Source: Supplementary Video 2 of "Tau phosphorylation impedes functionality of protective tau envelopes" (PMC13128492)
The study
The authors use purified proteins and live cells to ask how phosphorylation of tau, an axonal microtubule-associated protein, affects the way it binds microtubules. Earlier work described two binding modes: single molecules that diffuse and exchange rapidly, and cooperative, cohesive layers called envelopes.

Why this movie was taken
It is one of a pair comparing phosphorylated and dephosphorylated tau at the same concentration; this one is the dephosphorylated sample. There are no cells. GFP-labelled full-length human tau (2N4R, 441 aa), made in insect cells and treated with alkaline phosphatase, is added at 1.5 nM to taxol-stabilized microtubules (porcine brain tubulin) fixed to a coverslip. Imaging is by TIRF microscopy at room temperature. Cyan is the tau-GFP signal; no separate microtubule channel is apparent in the frames supplied. Single panel, 61 frames, printed clock from 00:00 to 05:00 min (about 5 s per frame if evenly spaced). Scale bar 5 µm.

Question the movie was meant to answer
How does dephosphorylated tau at this concentration bind and distribute along microtubules over time?

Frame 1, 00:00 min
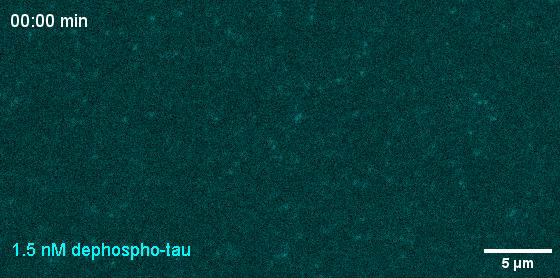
Tau is an intrinsically disordered axonal protein that grips the microtubule lattice through its positively charged repeat region and flanking proline-rich stretch, while its acidic N-terminal projection domain extends away from the surface. Earlier work shows that it can bind as single molecules that diffuse and exchange within seconds, or as envelopes, cohesive layers in which neighbouring taus hold one another on the lattice, grow from their edges and shield the microtubule from severing enzymes and some motors. Phosphates add negative charge to tau and would be expected to weaken both lattice binding and tau–tau contact. Here phosphatase has stripped them from insect-cell tau, and the test is whether 1.5 nM is enough for cooperative binding on fixed, taxol-stabilized microtubules.

At time zero no microtubule is occupied enough to be seen. The signal is only faint, scattered puncta, probably one or a few fluorescent molecules each, and nothing is outlined along its length. A few puncta fall in short oblique rows, but they are irregularly spaced with no continuous line between them, so they are more likely stuck to the glass than marking filaments. No envelope is evident; tau binding is at or before its start, and a single frame cannot show whether any of these molecules move.

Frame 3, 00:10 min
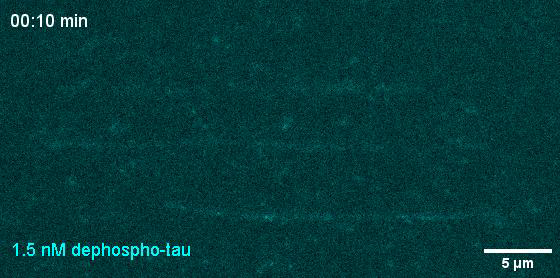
Tau has begun to load onto the microtubules, landing along much of their length rather than spreading from one end. By 00:10 its GFP faintly traces three roughly parallel filaments, the clearest running for about 25 µm. The field went out of focus around 00:05, probably as solution was added, so the first landings are hidden. Puncta on the glass are nearly as bright again as at time zero, however, so the faint lines mean that little tau is bound yet, not just that focus is poor. Such distributed loading fits independent binding from solution to many open lattice sites, probably helped by electrostatic attraction to tubulin's acidic tails.

Coverage is sparse and uneven. A few brighter spots on the clearest microtubule could be seeds where neighbouring taus start to cohere, or just chance clusters; no sharp-edged envelope is visible yet.

The time-zero puncta lie mostly away from these filaments, and many reappear in the same arrangement once a shift of the whole field by about 1 µm is allowed for. They are therefore material stuck to the glass, not early tau on microtubules.

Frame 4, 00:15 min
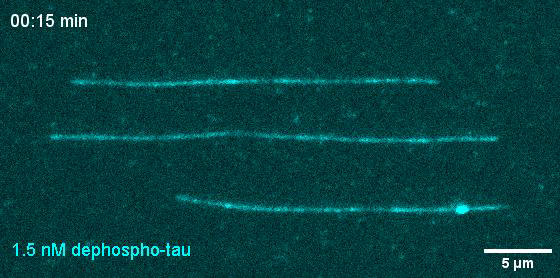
Dephosphorylated tau loads all three microtubules from end to end within a single 5 s interval, so 1.5 nM is enough to coat the whole lattice by about 15 s on the clock. The filaments, about 24 to 33 µm long, gain roughly five- to tenfold in tau signal, while puncta on the glass between them hardly change; refocusing can therefore explain only a little of the step. In other work dephosphorylated insect-cell tau stays on the lattice for about 4 s per visit (PMC13714281), so a coat of independently binding molecules should fill this fast once tau arrives.

Tau density is uneven: denser stretches of roughly 1 to 3 µm alternate with thinner ones on every filament, with no bias toward the ends. This fits many independent landing sites, and the denser stretches could be nascent envelopes in which neighbouring taus hold one another. Chance clustering or lattice differences remain possible until edges persist and advance.

One very bright spot on the lowest microtubule, near one end, was absent before. It may be a preformed tau cluster that landed, since 1.5 nM tau would have to gather very quickly to build it in 5 s.

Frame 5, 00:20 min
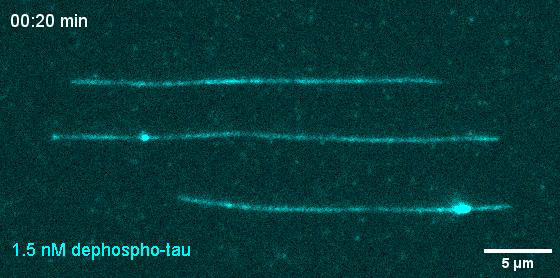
Tau on the lattice is rearranging more than accumulating: all three microtubules stay decorated end to end at roughly the same overall density, but several denser stretches have moved or evened out within 5 s. On the middle filament, the patches toward its right end have blended into a more uniform line, and gaps on the upper one have shifted. These changes are well above the background noise. They argue against most of those patches being nascent envelopes, whose edges should persist, and fit tau molecules that diffuse or exchange within seconds. A denser stretch left of centre on the upper microtubule does remain, so local cohesion or a favourable site is still possible there.

A second compact, bright spot has appeared on the middle microtubule, again within one interval, which would fit arrival of a preformed tau cluster. The first spot has stayed in place but lengthened along its filament from about 0.7 to 1.3 µm, with a smaller gain in thickness. That directional spread is what an envelope growing at its edges would do, although glare from a brightening spot contributes and another cluster landing beside it is possible.

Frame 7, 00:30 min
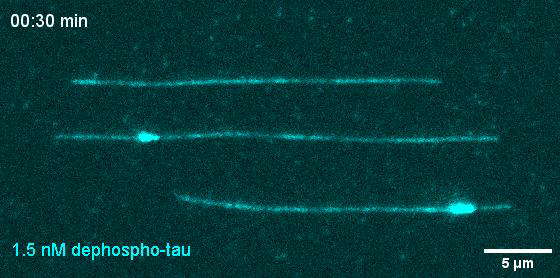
Two dense tau patches are now growing along their microtubules, while the remaining lattice keeps its thin, shifting coat at about the same density. On the middle filament, a smaller spot appeared just to the right of the first by 00:25, and by 00:30 the two had joined into one body, widening from about 0.7 to 1.7 µm. The patch on the lowest filament lengthened more slowly, from about 1.4 to 1.9 µm. Saturation exaggerates these sizes and hides how much tau each holds, but the lopsided extension along the filament is more than glare.

This weakens my earlier reading of the spots as preformed clusters that merely landed; they are more likely envelope nuclei, although a landed cluster could have seeded them. Bound taus probably recruit and hold incoming molecules at their edges, supplied from solution and by diffusion along the lattice. Further clusters landing side by side remain possible; steady advance of the edges would favour envelope growth.

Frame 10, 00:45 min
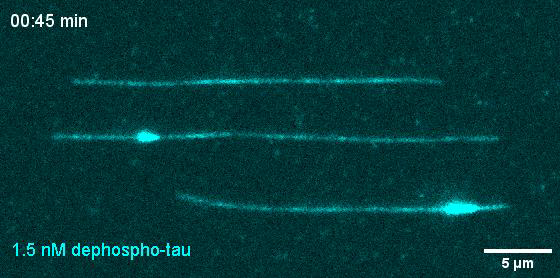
The tau patch on the lowest microtubule keeps extending at both edges, as an envelope would, while the one on the middle microtubule has nearly stalled. The lower patch lengthens in small steps from about 2.0 to 2.8 µm in 15 s, or roughly 50 nm/s over both edges, about half the pace of its first 10 s. It barely thickens across the filament, so saturation glare is unlikely to explain the lengthening. Its left edge, facing the long stretch of filament, advances about twice as far as the right one. Tau is probably being added where its neighbours can hold it, and the two edges need not be equally favourable.

The middle patch stays near 1.7 µm, so its earlier jump owed more to two spots merging than to edge growth. It may still be gaining tau that saturation hides.

Elsewhere the thin coat remains dynamic: a sparse gap near the right part of the middle filament appeared and refilled within seconds, and the upper microtubule has no dense patch. Mobile and cohesive-looking tau therefore coexist, and nucleation appears to be the rare step.

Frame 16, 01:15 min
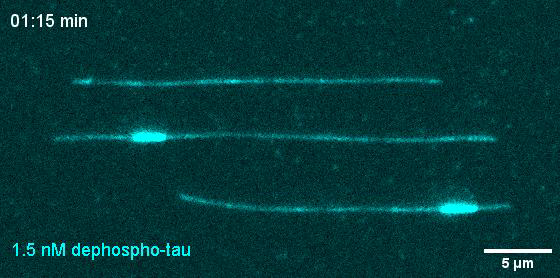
The two tau patches have swapped roles: the middle one resumes growing along its microtubule while the lower one slows to a stop. The middle patch holds near 1.7 µm until 00:55, lengthens to about 2.5 µm by 01:10, then barely changes. Its right edge moves first, by about a third of a micrometre within 5 s, and the left follows. The right edge ends with the larger gain, roughly 0.55 against 0.35 µm, for a combined 60 nm/s. The right part had been narrow and tapered since the two spots joined and now fills out to a blunt end, so some of this advance is that weaker part thickening. With no separate spot seen landing beside it, edge addition fits better than another cluster fusing, which strengthens the envelope reading.

The lower patch creeps perhaps 0.2 µm more at its left edge until about 01:00, while its right edge is already still, and then holds near 2.8 µm. Its growth therefore slowed steadily from its first seconds. Because one patch pauses while the other grows in the same solution, a shared shortage of tau is an unlikely sole cause; local lattice defects or a slow step in edge addition are possible. Tau may still be packing in unseen, since both patches are saturated.

The thin coat elsewhere keeps fluctuating, with no new lasting patch.

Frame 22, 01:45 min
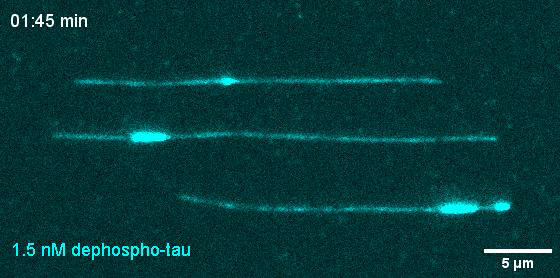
Tau has started two new dense patches within about 5 s of each other, so nucleation continues well after the coat has formed and every microtubule now carries at least one. The first appears at 01:20 at the lower microtubule's right end and grows from about 0.4 to 1.1 µm by 01:35-01:40, then slows. Its outer edge is pinned at the tip, so growth is one-sided, inward, as expected if tau extends only where there is lattice to bind.

The second appears at 01:25 on the upper microtubule, near the denser stretch noted earlier, and grows only slightly. That favours a locally permissive site, perhaps a lattice defect or curvature, although a landing cluster is still possible because each spot appears within one interval.

The older patches barely change: the middle one gains perhaps 0.2 µm and the lower stays near 2.8 µm. About 1 µm of thinly coated lattice still separates the lower patch from its new neighbour, so the two remain distinct.

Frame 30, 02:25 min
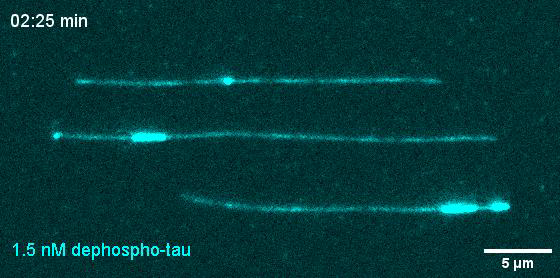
Tau has nucleated again, this time at the left tip of the middle microtubule, while the established patches have almost stopped lengthening. The coat at this tip thickens slightly from about 01:40, and the compact spot appears at 02:00. It stays at the tip, about half a micrometre wide, without clear inward growth. Two of the five dense patches now sit at microtubule ends, so frayed or curved lattice there may help neighbouring taus cohere. Five is too few to be sure, and a landing cluster could also stick at a tip.

The other end patch, on the lower microtubule, gains about 0.4 µm inward by 02:00 and then stalls, leaving about 0.75 µm of thinly coated lattice before the larger patch. The two large patches hold their length, and the upper spot stays compact, so the slight growth I reported there was probably flicker.

All the patches persist while the thin coat around them keeps fluctuating, which fits cohesive tau beside mobile tau. Growth has paused almost everywhere, yet the coat keeps the same average density on all three filaments. As the coat should follow the free tau concentration, a shared shortage of tau is not evident; a slow step or local lattice barriers at the edges fit better, although saturation could hide further packing.

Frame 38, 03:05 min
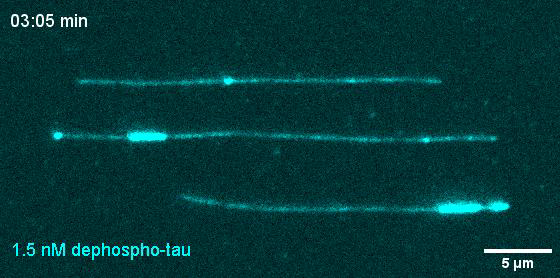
Tau is still being added to the two large patches, but slowly, so the pause I reported was not a full stop. Over 40 s the lower patch lengthens from about 2.9 to 3.3 µm, almost all after 02:45. Its right edge, facing the end patch, moves first and furthest, and the left edge begins to move only around 03:05. The middle patch gains roughly 0.3 µm, almost all on its left side. These gains average about 10 nm/s, well below the earlier 50 nm/s bursts. Edge addition is therefore intermittent and can favour one side, perhaps because of local lattice differences. The right edge of the lower patch had been still for about two minutes before it moved again, so a stationary edge is not necessarily blocked for good.

Tau at the middle microtubule's left tip dwindles until 02:45, then enlarges within one interval and stays larger. This suggests an unstable small assembly that captured more tau or another cluster. The end patch on the lower filament holds its length, so its gap to the larger neighbour narrows to about 0.5 µm, mainly through the neighbour's advance.

A spot at 03:05, about 5 µm from the middle filament's right end, could be a new nucleus, but one frame cannot establish that.

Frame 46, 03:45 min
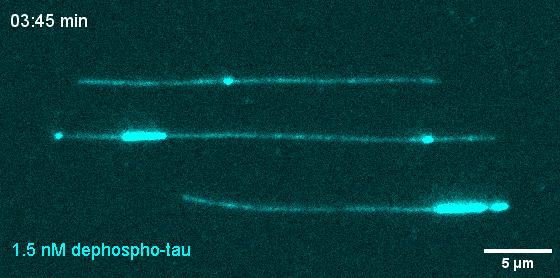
Tau has built a new dense patch on the middle microtubule, confirming the tentative nucleus I noted near its right end. The nucleus itself appeared within one interval, as the others did, but most of the later build-up is gradual: it wavers at 03:10, strengthens by 03:20 and reaches about 0.9 µm along the filament by 03:45. That slow assembly favours mobile taus cohering on the lattice, although a small landed cluster could have seeded it, and it shows that free tau still supports nucleation.

The lower large patch lengthens at both edges, from about 3.3 to 4.0 µm. The middle one gains about 0.4 µm, mostly after 03:20 and again only on its left. That repeated bias suggests something slows tau addition at its right edge, perhaps a lattice defect; microtubule polarity is unknown.

The two lower patches remain separated by perhaps 0.25 µm, near the optical limit. Tau at the middle filament's left tip shrinks again, from about 0.6 to 0.5 µm, losing ground on its outer side while its inner edge holds. The filament end beneath it may be shortening or shedding tau. The upper spot holds, suggesting that some nuclei stay small.

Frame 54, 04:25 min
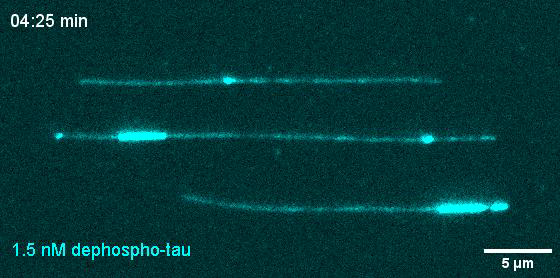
Tau assemblies have mostly settled into a holding phase: dense patches persist, but only the middle microtubule's large patch clearly lengthens. Its left edge advances about 0.3 µm, mostly by 04:00, while its right edge again stays put, which strengthens the case for a local barrier there. The newest patch, near that filament's right end, holds at about 0.9 µm, so its rapid build-up has ended.

The lower large patch stops at about 4 µm, and its narrow gap to the end patch remains open. If free lattice were all that tau needed, this gap should have filled, so something probably resists joining. In other work, envelopes form on taxol-expanded lattices by compacting them and displacing taxol (PMC13619133). Two compacted stretches anchored to glass might strain the lattice between them, but a lattice defect is equally possible.

Tau in the thin coat still redistributes within seconds: a brighter spot on the middle filament at 04:00 fades by 04:10. Most such local crowding evidently disperses before it can nucleate a patch.

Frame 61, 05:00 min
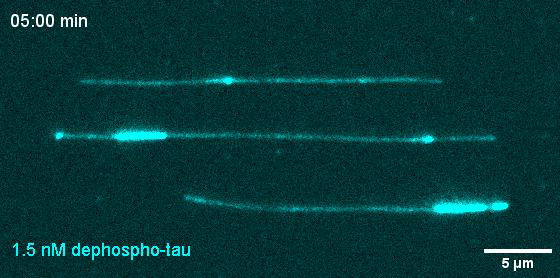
Cohesive tau is still spreading at the close of the movie, slowly and on one side. The middle microtubule's large patch advances 0.2 to 0.3 µm at its left edge, to nearly 4 µm, while its right edge again stays put. The lower large patch stays at about 4 µm, its edges moving no more than they flicker from frame to frame, and its right edge still faces an unclosed gap to the end patch. These stationary edges beside thinly coated lattice, in the same solution as an advancing edge, make local resistance likelier than a general shortage of tau, though neither a defect nor lattice strain is visible.

The small patches hold, and the coat keeps redistributing without a new lasting nucleus. The coat has lost only about 10 to 20% of its brightness over the movie, while puncta stuck to the glass have almost all faded, so bound tau in the coat is probably renewed from solution.

At 1.5 nM, dephosphorylated tau therefore binds in two ways at once: a sparse, mobile layer along every microtubule, and six persistent dense patches covering roughly a seventh of their length, the larger behaving like envelopes. Whether phosphate removal permits this requires the phosphorylated counterpart, and this movie does not measure molecular exchange inside the patches.

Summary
Dephosphorylated tau binds these microtubules in two ways. A sparse, mobile coat fills all three filaments between 00:10 and 00:15, and its local density changes within 5 s, as expected of tau that diffuses or exchanges; in other work dephosphorylated insect-cell tau stays about 4 s per visit (PMC13714281). The coat loses only 10 to 20% of its brightness by 05:00, while puncta stuck to the glass fade almost completely, so its tau is probably renewed from solution. Beside that coat, dense patches nucleate rarely and persist, probably because neighbouring taus hold one another. The first two appear at 00:15-00:20 on the lower and middle microtubules. The lower patch grows fastest at once, about 100 nm/s until 00:25, slows to about 50 nm/s and stops near 01:00; the middle one surges at about 60 nm/s from 00:55 to 01:10. Both later advance slowly and with pauses, each reaching about 4 µm by 05:00. New patches form at the lower filament's right end (01:20), on the upper filament (01:25), at the middle filament's left tip (02:00) and near its right end, where tau builds up gradually (03:05-03:45). All six remain at 05:00, covering roughly a seventh of the lattice. Growth along the filament with persistent edges fits cooperative envelopes, at least for the large patches; the small ones could include landed clusters.

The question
At 1.5 nM, dephosphorylated tau coats whole microtubules thinly within about 15 s, then concentrates into a few dense patches that persist and mostly extend from their edges over minutes. The movie answers this clearly for distribution: 00:20 shows the continuous coat, 01:15 the two growing patches, 03:05 continued nucleation, and 05:00 six patches beside thin coat.

It answers only partly for binding mode. Envelope-like cohesion is inferred from shape and growth; molecular exchange, tau density inside the saturated patches and protection of the lattice are not measured. In the paired movie of phosphorylated tau at the same concentration, the microtubules carry only a faint, patchy, shifting signal and no lasting dense patch grows in 5 minutes. That contrast supports an effect of phosphate removal, but each is a single field and display scaling may differ, so brightness cannot be compared. Other work agrees that phosphorylated insect-cell tau needs higher concentrations to form envelopes (PMC13714281).

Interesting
The middle patch's right edge stays nearly fixed from 01:15 while its left edge advances about 1.4 µm. A lattice defect, protofilament change or polarity-dependent addition could explain this. I am confident of the asymmetry, not its cause; the lower patch's right edge also stood still for about two minutes before moving again at 02:45, so a pause need not mean a permanent barrier. Polarity-marked microtubules and many patches would test it.

The two lower patches approach within about 0.25 µm but do not visibly join by 05:00. Lattice strain or a defect may resist fusion, or closure may simply be slow. Moderate confidence, since the gap is near the optical limit; longer, unsaturated imaging with labelled tubulin would help.

Several tau-decorated ends recede slowly: the upper microtubule's left end by about 0.6 µm, the lower one's left end by about 0.4 µm and the middle one's right end by about 0.2 µm, while the opposite ends of the upper and lower filaments stay put. A denser tau stretch beside the upper left end does not move, which favours loss from the tip over compaction or drift. Slow depolymerization despite taxol, or tau leaving the tip, could cause this. Good confidence in the upper recession, moderate in the others, because dim tips are hard to locate. A separate tubulin channel would distinguish these.

